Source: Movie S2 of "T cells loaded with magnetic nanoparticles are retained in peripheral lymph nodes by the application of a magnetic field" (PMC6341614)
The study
The authors coat T cells (human Jurkat line and mouse primary T cells) with magnetic iron oxide nanoparticles and test how the cells behave, in vitro and in mice, with and without an external magnetic field.

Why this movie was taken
It is the nanoparticle-loaded condition of a flow chamber assay; a companion movie shows nanoparticle-free cells. Cells were incubated for 2 h with positively charged, APS-coated nanoparticles (150 µg Fe/ml) and stained with calcein-AM (green, live cells). They were infused through a 0.4 mm high channel at 0.5 dyne/cm² (about 100 µl/min). A permanent-magnet system is applied at the upper part of the chamber partway through; the methods give 60 s after recording starts, with one image per second for 4 min. The printed clock runs from 00:01 to 01:10, apparently min:s; this file may be a shortened version. Coloured lines are probably cell tracks from the tracking software. Whether these are Jurkat or mouse cells, which magnet was used, and the scale are not stated.

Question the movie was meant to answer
How do nanoparticle-loaded T cells move under flow before and after a magnet is applied?

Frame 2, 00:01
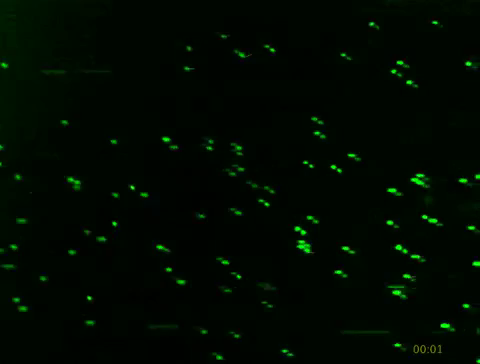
These are live T cells suspended in a flow chamber, each carrying a load of iron oxide nanoparticles. The APS coating is positively charged, so the particles probably bind the negatively charged cell surface, and some may have been taken up during the 2 h incubation. Calcein reports viability: intracellular esterases release the dye, and an intact membrane retains it. The nanoparticles themselves are not visible here.

In laminar flow, fluid is slowest at the walls and fastest mid-channel, so a cell's speed depends on its height, and cells that settle or adhere at the wall lag behind. At 0.5 dyne/cm², shear is gentle, in a range where lymphocytes can often make wall contacts. The experiment asks whether magnetic pull on the cell-borne iron can compete with drag and redirect or retain cells.

At 00:01, well before the nominal 60 s magnet time, the cells are dispersed with no accumulation on one side. Most are compact, so they are stationary or slow, probably near a wall; a few faint streaks share one axis, as expected of cells carried quickly by the stream. Many cells appear paired at the same offset, which suggests image doubling rather than cell conjugates. One frame cannot give flow direction or distinguish adhesion from slow drift.

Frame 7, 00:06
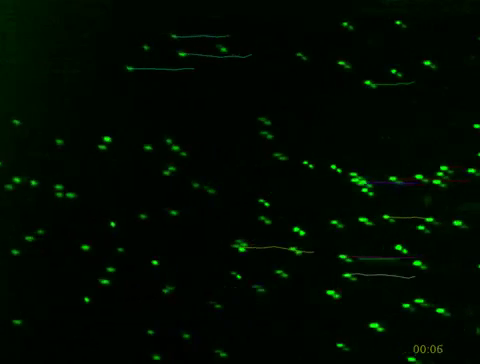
Flow now sets the motion of most of these T cells. They drift downstream in nearly straight, parallel paths, as the tracks show, at a pace that differs between cells but holds fairly steady for each until the last second, when the group as a whole slows by about a fifth. Most of the compact cells are therefore moving slowly, and only a minority, about ten, are stationary.

The speed differences fit the laminar profile. The slow majority have probably settled near a wall, while cells passing as long streaks are likely higher in the stream. Slow travel could also include rolling or brief wall contacts, which one image per second cannot resolve.

The scattered stationary cells hold position while neighbours pass them, so they are probably attached to the wall well enough to resist this gentle shear. Cationic particles binding a negatively charged surface could contribute, but ordinary adhesion could do the same. This is before the nominal magnet time, so such arrest need not reflect magnetic retention, and the drifting cells show no shared sideways deflection.

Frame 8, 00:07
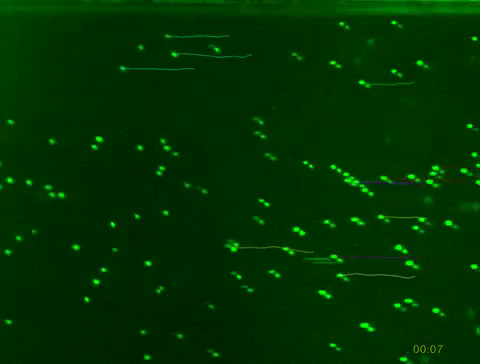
The flow itself is weakening under these T cells. The drifting cells advance downstream by about a quarter less than in the previous second, with no sideways shift, while the same scattered cells stay attached.

The streak near the middle of the stream shows that the loss is shared. If it is the same cell in each frame, it still covers roughly seven times the distance of its slow neighbours, but its own step has shortened along with theirs. The ratio supports a large difference in height above the wall, and its constancy suggests that the whole laminar profile has slowed, rather than that the slow cells have sunk or started to stick. The two cells nearest the newly visible band, possibly the channel's side wall, advance only about half as far as many others, perhaps because that wall slows the fluid.

The background rises across the whole field, so this is a change in light or detection, not a calcein response. Together with the slowing it could mark someone handling the chamber, perhaps to bring in the magnet, since this file may be shortened. A sustained deflection or new arrests would be the test.

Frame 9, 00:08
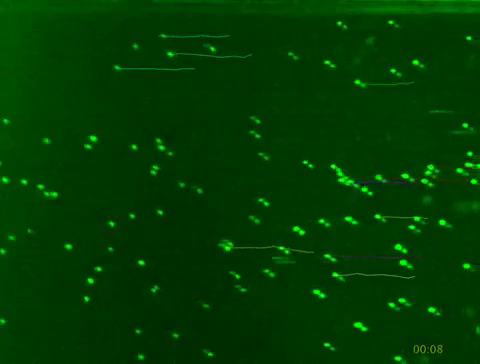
The flow carrying these T cells keeps losing speed. The drifting cells now advance less than half as far per second as they did up to 00:05, and the fast midstream cell has slowed too, still covering six to seven times a slow cell's step. Height therefore still sets the relative speeds while the flow as a whole falls, probably at its source.

No magnetic response is clear yet. Arrested and drifting cells shift sideways together by a very small, equal amount, which is the chamber being nudged rather than a force on the cells. With the raised background, this fits handling of the setup. The arrested cells remain attached, and I see no clear new arrest.

In the crowded group, a drifting cluster advances among arrested neighbours without stopping or pulling them loose. Proximity to attached cells has not been enough to capture it in this second, even with weaker drag. The cells may differ in adhesion, or pass at slightly different heights and never touch; this view cannot separate the two.

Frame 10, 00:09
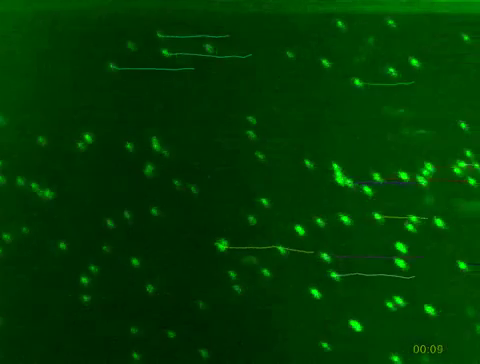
The flow carries most of these T cells at well under half their opening pace, and no selective magnetic response is evident: the small sideways shift is about equal from one side of the channel to the other, so the chamber has probably been nudged again. A drifting cell in the upstream half has drawn level with an arrested neighbour on its magnet side, which has barely moved. Two cells this close should meet similar flow if they are at the same height, so wall attachment probably explains the difference.

The two streaking cells seen upstream cover about ten times a slow cell's step, and the earlier midstream streak about seven. These fast cells therefore differ in speed, as expected if they occupy several heights in the laminar profile.

In the crowded group, drifting cells now overlap arrested ones, so this frame cannot show whether any are caught. Cell pairs merge into single blurred shapes across the field, arrested cells included, which supports image doubling rather than cells fusing or lifting out of focus.

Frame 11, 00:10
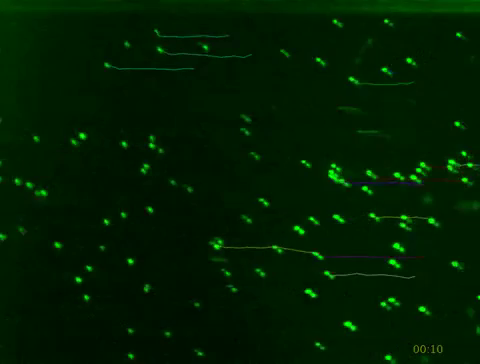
A sideways force now starts to act on these T cells. Cells in the half of the channel nearest the magnet side step toward it by roughly a third of their downstream step, cells farther across by about half as much, and cells near the opposite side hardly at all. A nudged chamber would move every cell equally, and several arrested cells stay put, so this gradient is the first sign expected of magnetic pull on cell-borne iron. It appears just as the background falls back, which fits the magnet being placed while the setup was open to light.

Some attachments give way at the same time. At least three cells that had been held since the start begin to move downstream and toward the magnet side. Drag is far weaker than when they were holding, so flow alone should not have freed them; the pull may have peeled them off, or the handling may have jarred them loose.

In the upstream half, the drifting cell that had drawn level with its arrested neighbour has moved ahead of it. Passing so close did not capture the cell.

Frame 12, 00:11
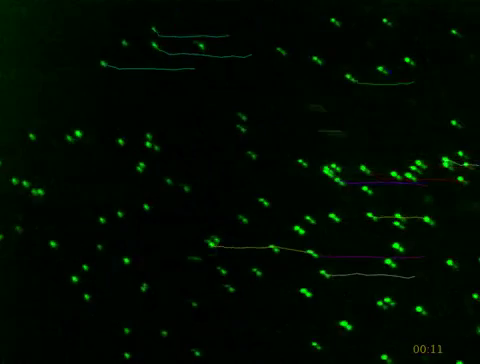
The sideways force on these T cells is sustained and clear. Drifting cells move downstream at only about a third of their opening pace, and many also shift toward the upper side of the channel, where the magnet is said to be applied. Some arrested cells, such as the one midway along the channel, stay put, so this is not simply a shift of the chamber.

The sideways step is clearest in the upper half, reaching roughly half the downstream step or more in many cells, and slight near the opposite side. That gradient fits magnetic pull on cell-borne iron, which weakens with distance; unequal nanoparticle loads could explain differences between neighbours. The slowed flow makes the paths steeper than the pull alone would. The fast streaks deflect little, and I cannot say why.

One more cell held since the start, beside the crowded group, has now let go and drifts off, so attachment that resisted the earlier flow is still failing in places. A transverse flow disturbance remains possible, and no cell is yet captured at the wall.

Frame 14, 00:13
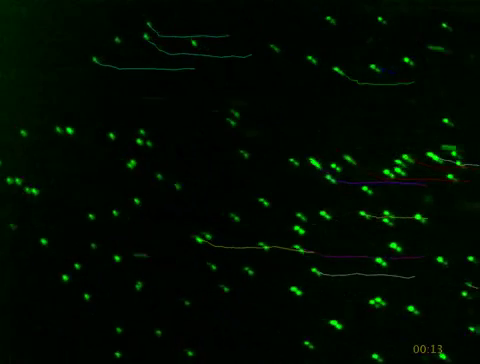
The sideways pull on these T cells has now lasted two more seconds, so they keep moving toward the upper, magnet side while flow carries them downstream. It still weakens with distance: upper tracks slope at up to about 45°, whereas cells near the opposite side move almost straight downstream.

The fast streaks help explain what I could not earlier. One in the lower half travels about six times as far downstream as its slow neighbours yet moves sideways by a similar small amount. That fits a magnetic force that is much the same whatever the flow speed, leaving fast cells less time to be deflected. A transverse current should probably carry fast cells sideways more, so this alternative weakens.

Nearby upper cells still deflect very unequally, probably through differences in iron load or in hindrance close to the wall. The arrested population is changing over as well: while released cells drift away, two cells in the upper half that had been drifting come to rest, away from the magnet-side edge. Weaker drag may have let wall contacts hold, or the pull may also press cells onto the wall they travel along. Other arrested cells hold. No capture at the edge is visible yet.

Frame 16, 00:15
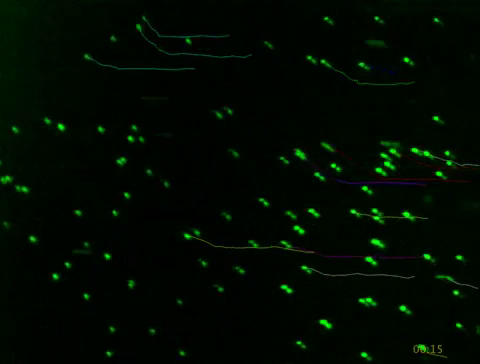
The pull still carries these T cells toward the magnet side as they drift downstream, and their unequal responses now suggest that distance from the magnet is not the whole story. Two cells that were almost level upstream of the left edge separate: one moves sideways more than twice as far as the other. One cell near the opposite side also climbs about as much as many upper cells, so my simple distance gradient needs qualifying. Such neighbours probably differ in iron load, although different heights or wall friction could also contribute.

Two of the tracked cells nearest the magnet side now travel at more than 45°. The steeper path comes mainly from a shorter downstream step while the sideways step stays similar. They may be entering slower fluid near a wall, or the field may also pull slightly upstream. They are still moving, so this is not capture.

The bright arrested cell that a drifter passed at 00:10 has now let go and moves downstream and slightly toward the magnet side. It had resisted a flow about twice as fast, so added pull, or a bond that failed late, probably freed it. Several other arrested cells remain held.

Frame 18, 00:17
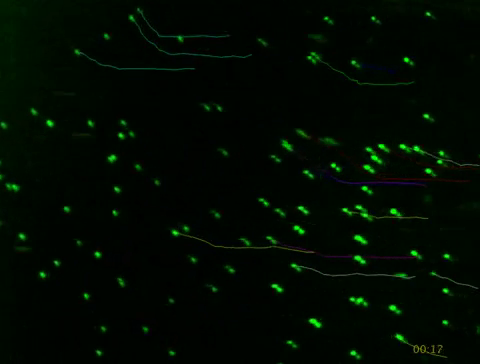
The T cells are still sorting by how strongly each responds to the pull, and the strongest movers are not confined to the magnet side. One cell midway across the channel and one near the opposite side each cover about twice a typical slow cell's downstream step, yet also move sideways at least as far as any other tracked cell. Many of their neighbours climb only a little. Distance alone cannot explain this, so these two probably carry more iron. They may also sit slightly higher, with less drag from the wall, or the pull may have lifted them into faster flow.

The fastest streaks still deflect little, so my earlier claim that sideways motion is much the same at all speeds was too simple.

The two leading cells nearest the magnet side now climb more than they advance, but they have not stopped. Nearby, a deflected cell reaches an arrested one and overlaps it; whether it sticks or passes is undecided. Other arrested cells hold.

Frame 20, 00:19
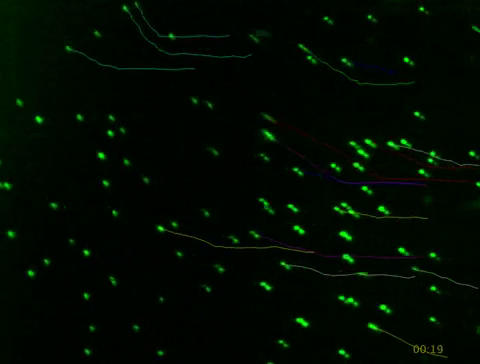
The overlap left open at 00:17 is resolved: the pulled T cell nearest the magnet side slid on past its arrested neighbour, which barely moved. Contact with an attached cell, if they touched, did not hold it.

The strongest new evidence for unequal iron loads comes from cells with similar downstream speeds. In the crowded middle, a strong responder moves downstream only slightly slower than a streaking cell in the lower half, yet climbs roughly nine times as far. The cell nearest the opposite side also climbs far more than that streak. Neither speed nor distance alone explains this, so these cells probably carry different amounts of iron; equal speeds could still hide different heights in the channel.

The two leading cells keep climbing, and one has almost stopped advancing downstream. Slow fluid beside a wall, or an upstream magnetic component, could cause this, but continued climbing means it is not yet captured. Most others hold their earlier drift.

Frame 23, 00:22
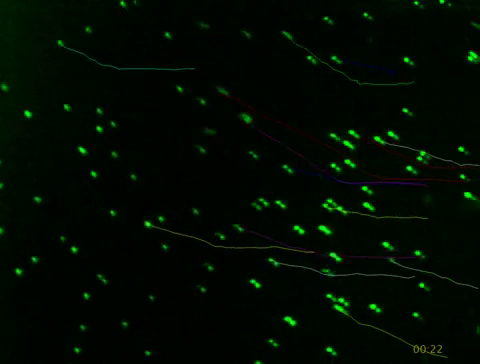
The first candidates for magnetic retention appear here. The two leading T cells climb a last short step by 00:20, then hardly move in either direction for about two seconds, while nearby cells drift on. If the channel wall lies here, the pull may have pressed them against it, where slow fluid and wall friction resist drag. They sit at the field's edge, so clipping could hide further climbing; capture remains provisional.

A fast cell upstream climbs steeply to the same side, then slows sharply on reaching the edge, which also fits arrival at a wall.

The flow has weakened again, with slow drifters losing about a fifth of their downstream pace, yet their sideways step is unchanged. A tilted current should lose both together, so a force that does not depend on the flow fits better. The strong responders keep their steep paths. The one nearest the opposite side travels downstream about as fast as the lower streak but climbs several times more, again pointing to unequal iron loads. Some of the fastest cells are dim and blurred, consistent with lying at another height in faster flow. Several scattered arrested cells still hold.

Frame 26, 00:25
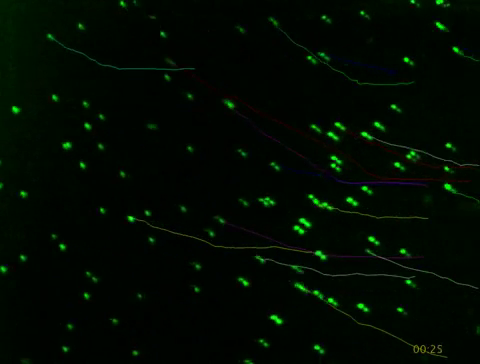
Retention on the magnet side looks firmer: the two leading T cells have now held position for about five seconds. Another strongly pulled cell climbs steeply to the same edge, then nearly stops in the last second, close to an earlier arrival. Drifting cells just short of this edge take smaller downstream steps than cells farther away, so slow fluid beside a side wall probably helps the pull hold cells there. Clipping at the edge still keeps capture provisional.

Three dim, blurred cells in the upper half sharpen the case for unequal iron loads. They travel downstream at nearly the same speed, suggesting similar heights, yet one climbs about four to seven times as far as the others.

Strong pull does not make these cells clump lastingly. Two overlapping cells upstream separate, one climbing far more steeply, and a strong responder near the opposite side slips past two slower neighbours without dragging them along.

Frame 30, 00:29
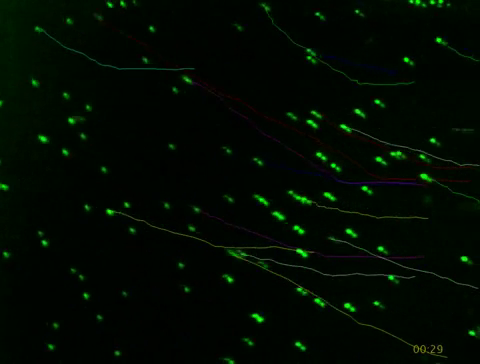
Retention at the magnet side is now accumulating: a strongly pulled T cell just short of the upstream stretch of that edge climbs to it by about 00:27 and stays among the earlier arrivals, forming a short row. Field force on iron plus slow near-wall fluid would explain this, and nearby cells do advance only about a third to half as far as mid-channel cells. Crowding could reflect a shared landing zone, or attraction between magnetized cells. Clipping still hides whether they sit on a wall.

Two dim fast cells again suggest unequal iron loads: each travels a similar distance downstream, yet one climbs roughly five times as far. A new streak upstream runs almost straight, so some cells still escape notable deflection.

Arrested cells hold while drifters pull clear of two of them, so these close passes did not capture the drifters. The strong responder from the opposite side now overlaps a slower cell; whether it passes is undecided.

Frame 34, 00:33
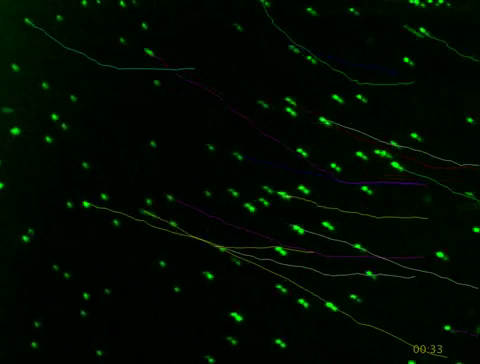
The pull on these T cells persists, and the overlap left open at 00:29 resolves: the strong responder from the opposite side passes its slower neighbour without carrying it along. It now travels downstream roughly four times as fast as that cell, up from about twice a typical slow cell's step at 00:17. The flow has picked up again, by about a quarter for slow cells since the mid-00:20s, but that cannot explain the larger ratio. This cell was probably lifted off the wall into faster flow, perhaps by a magnetic component along the viewing direction.

Two fast cells give the sharpest case yet for unequal iron loads. Both cover similar downstream distances each second, but one runs almost straight while the other, newly arrived on the magnet side, climbs roughly ten times as far. Different heights could still contribute.

The row at the upstream stretch of the magnet-side edge stays in place, so retention there outlasts several more seconds of shear. Several scattered arrested cells also hold; a dim climber now overlaps one of them, outcome undecided.

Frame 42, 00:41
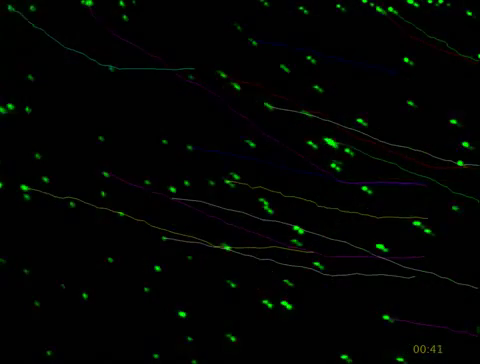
The pull keeps delivering T cells to the magnet side, and one complete crossing now shows how flow loses hold of a cell. A strong responder tracked from mid-channel falls from a fairly steady downstream pace to almost none by about 00:38, keeps climbing for a few seconds, then settles at the edge among earlier arrivals. Slow fluid beside a wall probably cuts drag before wall contact stops the climb, though clipping still limits that reading.

The stream is meanwhile recovering. Slow drifters now move downstream about a third faster than around 00:30, yet their sideways step has not changed. That is what a steady magnetic force predicts and a tilted current does not.

Two more cells climb to just short of the upstream row, lengthening the crowd there; its older members barely shift.

Strong pull does not guarantee capture. The strong responder from the opposite side speeds up further, partly with the recovering flow, and leaves view downstream by 00:38, still climbing; it may also have been lifted into faster layers.

The overlap from 00:33 resolves: the dim climber passes its arrested neighbour, which stays attached.

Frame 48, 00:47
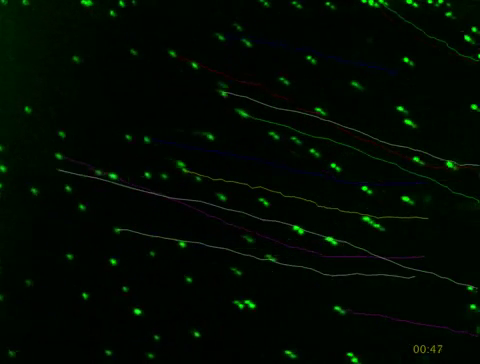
The pull is still packing T cells along the magnet side while flow carries the rest. The two latest climbers at the upstream row close the remaining gap and join the earlier arrivals, which barely shift. Cells just short of this edge usually advance less than a third as far as mid-channel cells, so slow near-wall fluid probably still aids retention, though clipping hides any contact.

In the crowded upper-middle group, overlapping cells separate: one travels over twice as far downstream and climbs steeply, while its partner moves almost straight. They probably differ in iron load or height, and the overlap did not bind them. A dim, fast cell also leaves its arrested neighbour behind without capture. Near the opposite side, several cells hardly climb, so the distance trend persists.

Slow drifters keep the faster downstream pace they had reached by 00:41, and their sideways step is again unchanged, so the balance of pull and flow is steady over these seconds.

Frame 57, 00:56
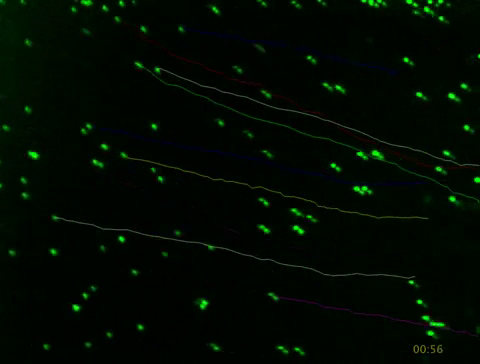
The pull and flow continue to sort these T cells into retained, drifting and escaping groups. The row on the magnet side withstands nine more seconds of shear, including its latest arrival, while several slow climbers close in on its upstream end and crowd it further.

Two strong responders in the upper half, tracked side by side, now swap order. The one behind overtakes by about 00:53, travelling about 1.6 times as far downstream and climbing twice as far. It may carry more iron and sit higher in the flow; cell height and load remain entangled here. Two tracked climbers leave view downstream still climbing, so deflection often ends in escape before capture.

A drifting cell reaches an arrested neighbour midway across the channel, overlaps it for a few seconds, seems to slow, then slides ahead. Brief contact or slower fluid could explain this, but the arrested cell holds position and neither is captured by the other. Near the opposite side, drifters still climb little.

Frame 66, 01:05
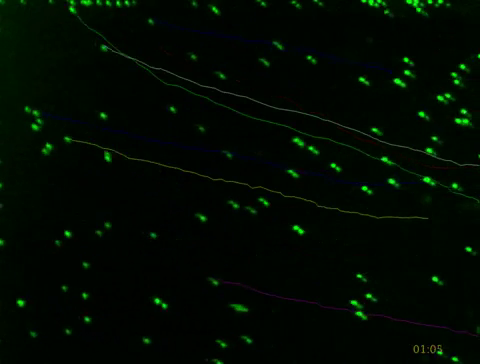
The pull keeps collecting T cells on the magnet side, now filling the downstream stretch of that edge, where slow climbers have drawn a loose group into a row. One tracked climber heading there repeats the braking seen at 00:38: its downstream step falls by roughly half over the interval while its climb stays similar, so its path steepens past 45° as it nears the edge. Slow near-wall fluid probably weakens drag before retention begins.

In the upstream part of the field, midway between the two sides, a cell overtakes a neighbour, overlaps it for a few seconds and separates, having gone about 1.6 times as far downstream and climbed well over twice as far. Load, height or both may differ, but the overlap did not bind them. Several scattered arrested cells still hold.

The clock passes 01:00, the nominal magnet time, without any change in the tracked slopes. This supports the pull having begun around 00:10, in a shortened or differently timed file.

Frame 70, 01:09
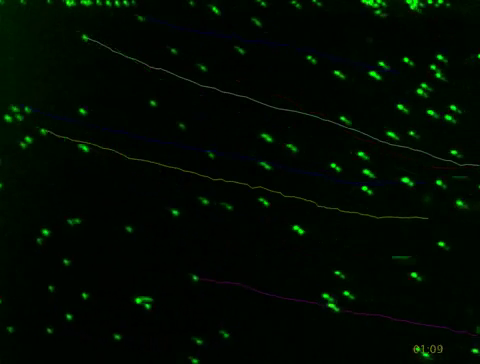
The tracked T cell that had been braking as it climbed now reaches the magnet-side edge and joins the downstream row. The row keeps its place, so retention there still withstands the shear; clipping keeps wall contact an inference.

A faint, fast cell climbs steeply through the upper field and appears to slow abruptly at the crowded upstream stretch of the same edge. Even a cell in fast flow can apparently be held if the pull gets it there before it is swept away. Another streak, in the lower half, travels downstream at a similar pace but does not visibly climb. Unequal iron loads probably contribute, although that cell is also farther from the magnet.

Most other drifters keep their earlier slopes, and scattered arrested cells remain attached. Near the opposite side, a streaking cell catches up with a slower pair and overlaps it; whether it passes is undecided.

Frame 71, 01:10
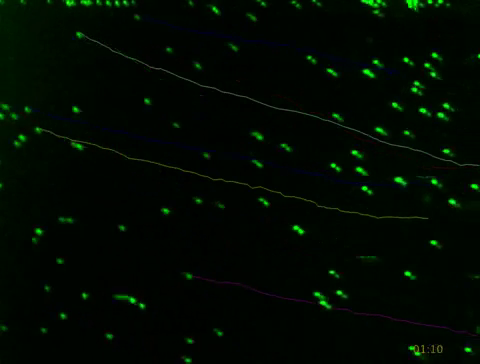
The last second shows flow and pull still dividing these T cells without a new capture. The overlap near the opposite side is resolving as a pass: the streaking cell moves ahead about three times as far as the slower pair, which keeps its usual small step, so the encounter neither stops it nor drags them along.

Two streaks offer a useful check on distance from the magnet. One in the upper half and one in the lower half cover almost equal downstream distances, about five times a slow cell's step, and neither visibly climbs. Being closer did not deflect the upper one, so it probably carries little iron, although one second is a short test.

Both rows on the magnet side hold, about twenty cells at rest along an edge that held none before the turn, as do several scattered arrested cells, while most drifters keep their slanting paths. Magnetic pull thus appears to retain some cells, but in a flow that moves slow cells at only about half their opening pace, and many still escape. The retained cells keep their calcein signal, with no visible sign of membrane failure.

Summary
These calcein-positive T cells move under two forces: drag from laminar flow and, apparently, magnetic pull on the iron they carry. In other mouse T cells loaded the same way, APS particles sat at the cell membrane (PMC6683429). From 00:01 to 00:05 the cells drifted downstream in nearly straight, parallel paths, at speeds that probably varied with height above the wall, and about ten stayed attached. From 00:06 to 00:11 the whole flow slowed, leaving drifting cells about a third of their opening pace. At 00:10, as the background fell back from a brief rise, drifters also began moving toward the magnet side, and those slanting paths persisted to 01:10. About half of the attached cells let go between about 00:09 and 00:14, while two drifting cells came to rest. Deflection was generally weaker near the opposite side but differed greatly between neighbours, probably through iron load and height. Several tracked cells lost downstream speed as they neared the magnet side, where slow near-wall fluid probably reduced drag. Leading cells stopped there by about 00:22, and by 01:10 about twenty were at rest along an edge that held none at 00:11. Many others left downstream still climbing or barely deflected. Most cells kept their calcein signal, with no visible sign of membrane failure over this short period.

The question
The movie answers it largely. Before the change, cells follow the flow in straight paths (00:01–00:09). Afterwards most drift obliquely toward the magnet side (00:10 onward; clear at 00:19 and 00:41), and some are retained there (00:22 to 01:10). In the companion movie of nanoparticle-free cells, a similar brightening and a small jolt of the whole field occur at 00:12–00:13, which probably mark magnet placement in both; those cells then keep straight paths and a steady pace, and none comes to rest at that edge. Nanoparticles therefore appear necessary. A tilted current is unlikely: slow cells' downstream pace later rose by about 60% (mid-00:20s to about 00:40) while their sideways step stayed the same. Two limits remain. Magnet placement itself is not visible and comes well before the nominal 60 s. The flow also fell just before the turn and recovered only to about half its opening pace, whereas the companion flow was steady, so the slope and capture rate here are not those of the opening flow. Clipping hides wall contact.

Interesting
First, neighbouring cells with similar downstream speeds climbed very differently (00:25, 00:33). Uptake or binding of iron may vary between cells; height is a confounder. I am fairly sure of the difference, moderately of the cause. Measuring iron in individually tracked cells, with depth-resolved imaging, would test it.

Second, attachment changed over when the pull began. About half of the cells held since the start let go within about five seconds, although drag was falling, while the others stayed to 01:10. Pull may peel off weakly held, iron-rich cells, but the handling jolt could also loosen them: one of the few attached nanoparticle-free cells came loose about five seconds after its jolt. The release is clear; its cause is unknown. More cells were attached here than in the companion, so cationic particles might strengthen adhesion, though numbers are small. A jolt without a magnet, integrin blockade and a passivated surface would separate these.

Third, retained cells at the downstream stretch formed a fairly evenly spaced row, while upstream ones crowded together (01:10). Spacing might reflect repulsion between magnetized cells, and crowding a stronger field gradient or earlier arrival. Confidence is low because of image doubling and clipping. Mapping the field, rotating the magnet and imaging past the edge would test this.

